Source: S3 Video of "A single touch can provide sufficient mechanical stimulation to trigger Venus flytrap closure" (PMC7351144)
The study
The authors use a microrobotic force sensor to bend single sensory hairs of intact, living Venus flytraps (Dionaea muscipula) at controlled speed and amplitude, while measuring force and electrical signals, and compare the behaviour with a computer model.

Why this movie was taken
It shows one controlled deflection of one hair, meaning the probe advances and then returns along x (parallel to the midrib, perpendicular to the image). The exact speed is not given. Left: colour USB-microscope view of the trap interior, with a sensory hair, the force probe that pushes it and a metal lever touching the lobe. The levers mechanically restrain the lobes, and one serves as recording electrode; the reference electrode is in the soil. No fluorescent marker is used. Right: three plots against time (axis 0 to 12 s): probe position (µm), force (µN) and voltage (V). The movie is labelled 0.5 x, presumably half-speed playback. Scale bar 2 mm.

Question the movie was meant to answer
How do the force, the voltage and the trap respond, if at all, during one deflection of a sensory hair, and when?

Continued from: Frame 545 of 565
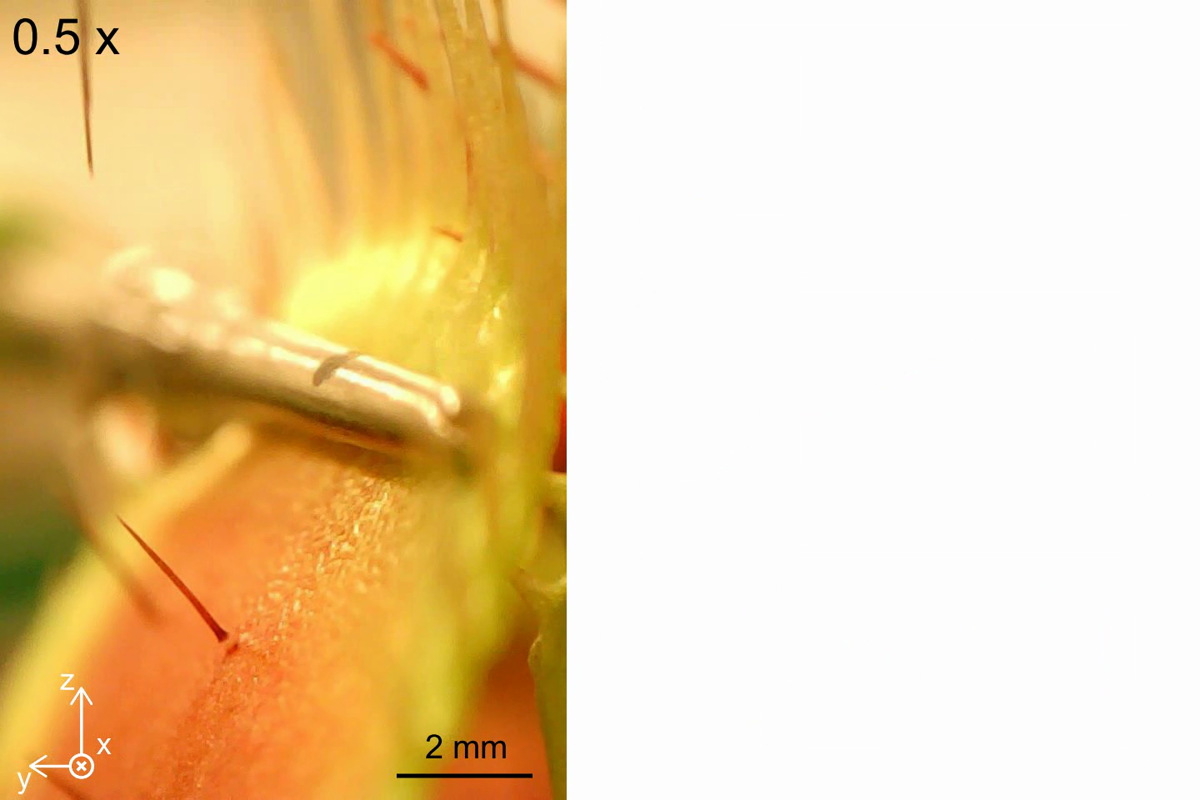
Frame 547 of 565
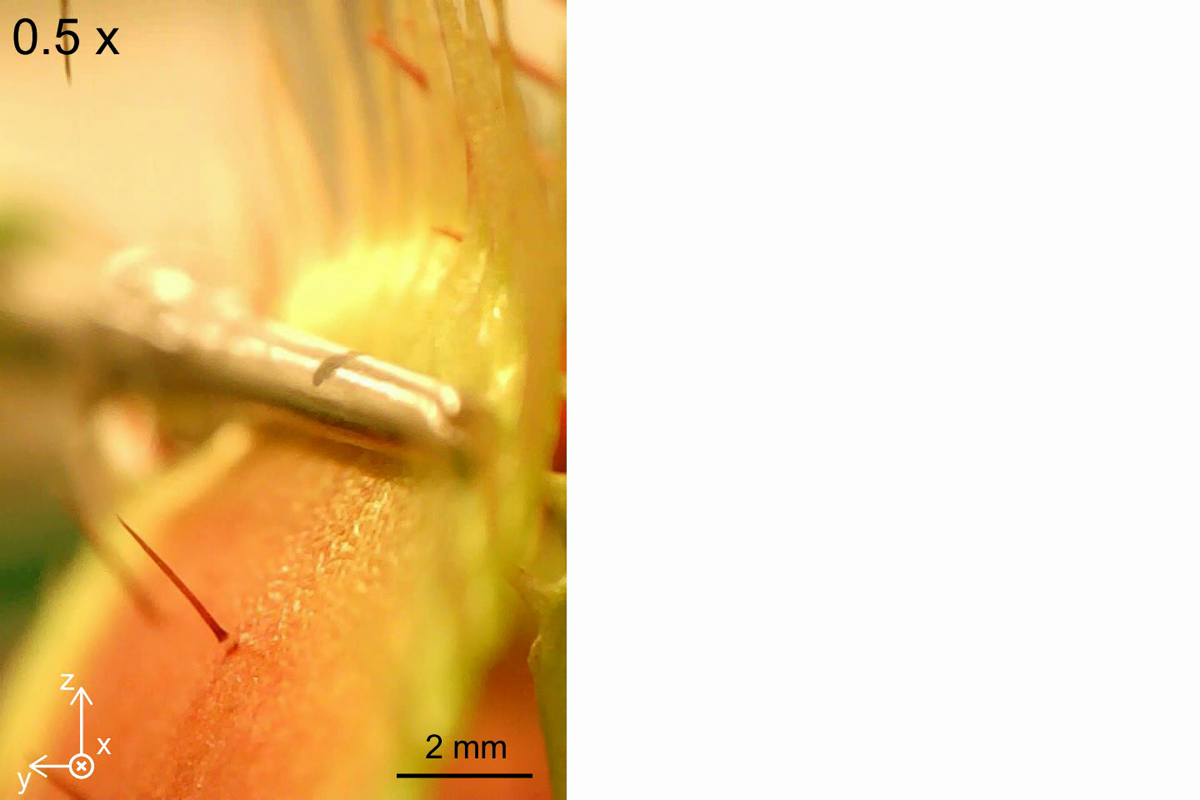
The trap did not visibly change: the hair keeps its angle and its foot stays in place, and the lobe holds its position against the lever. The probe has moved roughly another 1.3 mm away, in a single step, which shows that this view is a fresh one.

The unchanged lobe is therefore slightly better evidence that no sudden closing movement is under way. The hair also shows no slow sag or delayed rebound, which agrees with its hinge having already recovered elastically after it slipped free. Neither observation shows whether the lobe is still straining against the lever, or whether its cells have regained their resting voltage.

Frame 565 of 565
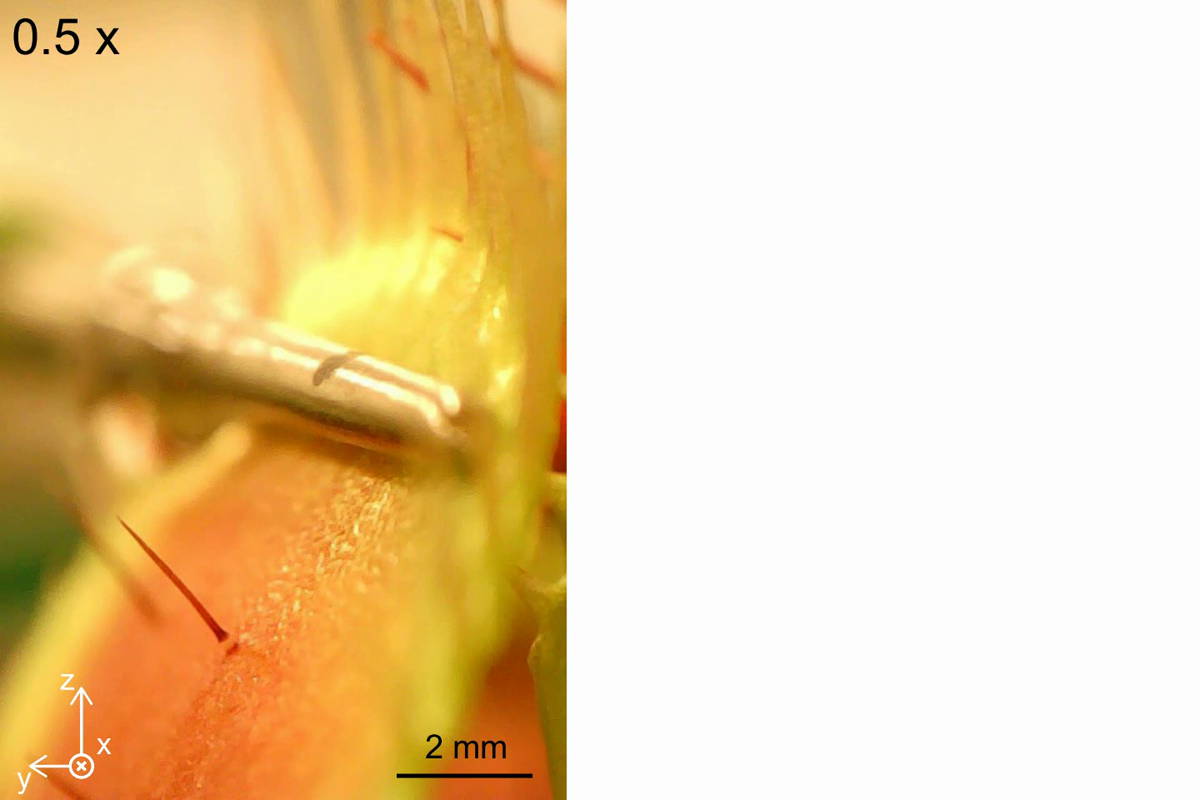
The trap ends the movie held open, with no visible change in the hair or lobe as the probe leaves the view entirely. The hair keeps its angle and its foot stays put, while the lobe has not moved against the lever. This interval is probably about 0.4 s of real time, long enough to reveal a fast snap of the kind other traps make in a few tenths of a second, so none followed the probe's removal. A held lobe could still be under closing stress, and slow changes in turgor or calcium would not show.

Overall, the movie supports one slow, sustained bend firing two action potentials about 1 s apart, with marked closure and a drop in force soon after. The growing stretch at the hair's base probably re-excited its sensory cells without a second touch. Whether the later voltage dips were further spikes remains unresolved.

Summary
A Venus flytrap hair is a stiff lever on a flexible base. From other work, bending stretches sensory cells there, and action potentials spread across the lobes. Here the probe touched the hair at about 1.1 s and kept bending it at 57 µm/s, about 0.05 rad/s. An action potential began near 2.3 s (about 180 µN, 65 µm past contact) and a second peaked near 3.45 s, without any second touch. The lobe, still until then, began to move at about 3.5-3.6 s, just before closure is marked at about 3.7 s. Its far edge moved fastest at about 0.7 mm/s, shifted 0.4 mm in the first 1.3 s, and crept to about 0.65 mm. The hair's foot moved about 0.2 mm, and the lever yielded by a similar amount. Force fell from about 350 to 270 µN as the lobe jerked, then rose to about 700 µN. The hair slipped free at about 11.05 s and sprang back straight. The lever probably kept the trap from closing fully. Calcium from both spikes probably summed to trigger closure, but calcium was not imaged.

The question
The movie answers the question clearly for this one hair until closure, and partly afterwards. One slow, sustained deflection raised force almost linearly from 1.1 s and fired two labelled action potentials about 1 s apart. Lobe movement began within about 0.15 s of the second peak, with the marker about 0.2 s after it. Frame 159 shows both spikes, the marker and the first lobe shift; frame 171 shows the force drop and continuing movement. In the paper's double-touch movie, two quick bends each fired one action potential before closure. The classic "two touches" count therefore looks like a count of action potentials, not contacts. This speed lies in the range, 0.03-4 rad/s, in which single bends of sufficient amplitude are reported to close traps (PMC8595191). The return stroke is not answered: the hair slipped off first, and the traces end at 12 s. One trial also cannot give the speed or amplitude limits, or show whether later voltage dips were spikes.

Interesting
1. The sensory cells were bent for seven more seconds after closure, yet fired no clear spike. The cells may adapt, or the membrane may become less excitable; hairs held still for 30 s also fire none (PMC8595191), but this bend was still growing. The dip near 6.2 s came without any jerk in force or lobe, so a third spike is not excluded. The voltage jump at release was faster than either labelled upstroke and looks more like an artefact (moderate to low confidence). Intracellular recording during held and ramped bends would separate spikes from electrode movement.

2. The restrained lobe moved fast at first, then slowed continuously into a creep lasting seconds. One exponential fits poorly; a fast component of roughly half a second to a second plus a slow one fits better. The fast part could be elastic release and the slow part continued water movement, tissue relaxation or yielding of the lever. I am fairly sure of the time course, but not the causes. A force sensor on the lever, with strain mapping of the lobe, could test this.

3. The hair's apparent stiffness fell from about 2.6 µN/µm soon after contact to 2 before the lobe moved, and later to 1.1, yet the hair recovered its posture. The hinge may relax viscoelastically: isolated measurements report about a third of the bending moment lost in 30 s (PMC8595191). Lobe creep and lever geometry also contribute, and whether relaxation protects the cells is a guess (low confidence). Repeated bends of hairs on immobilised lobes, checking firing each time, would tell.

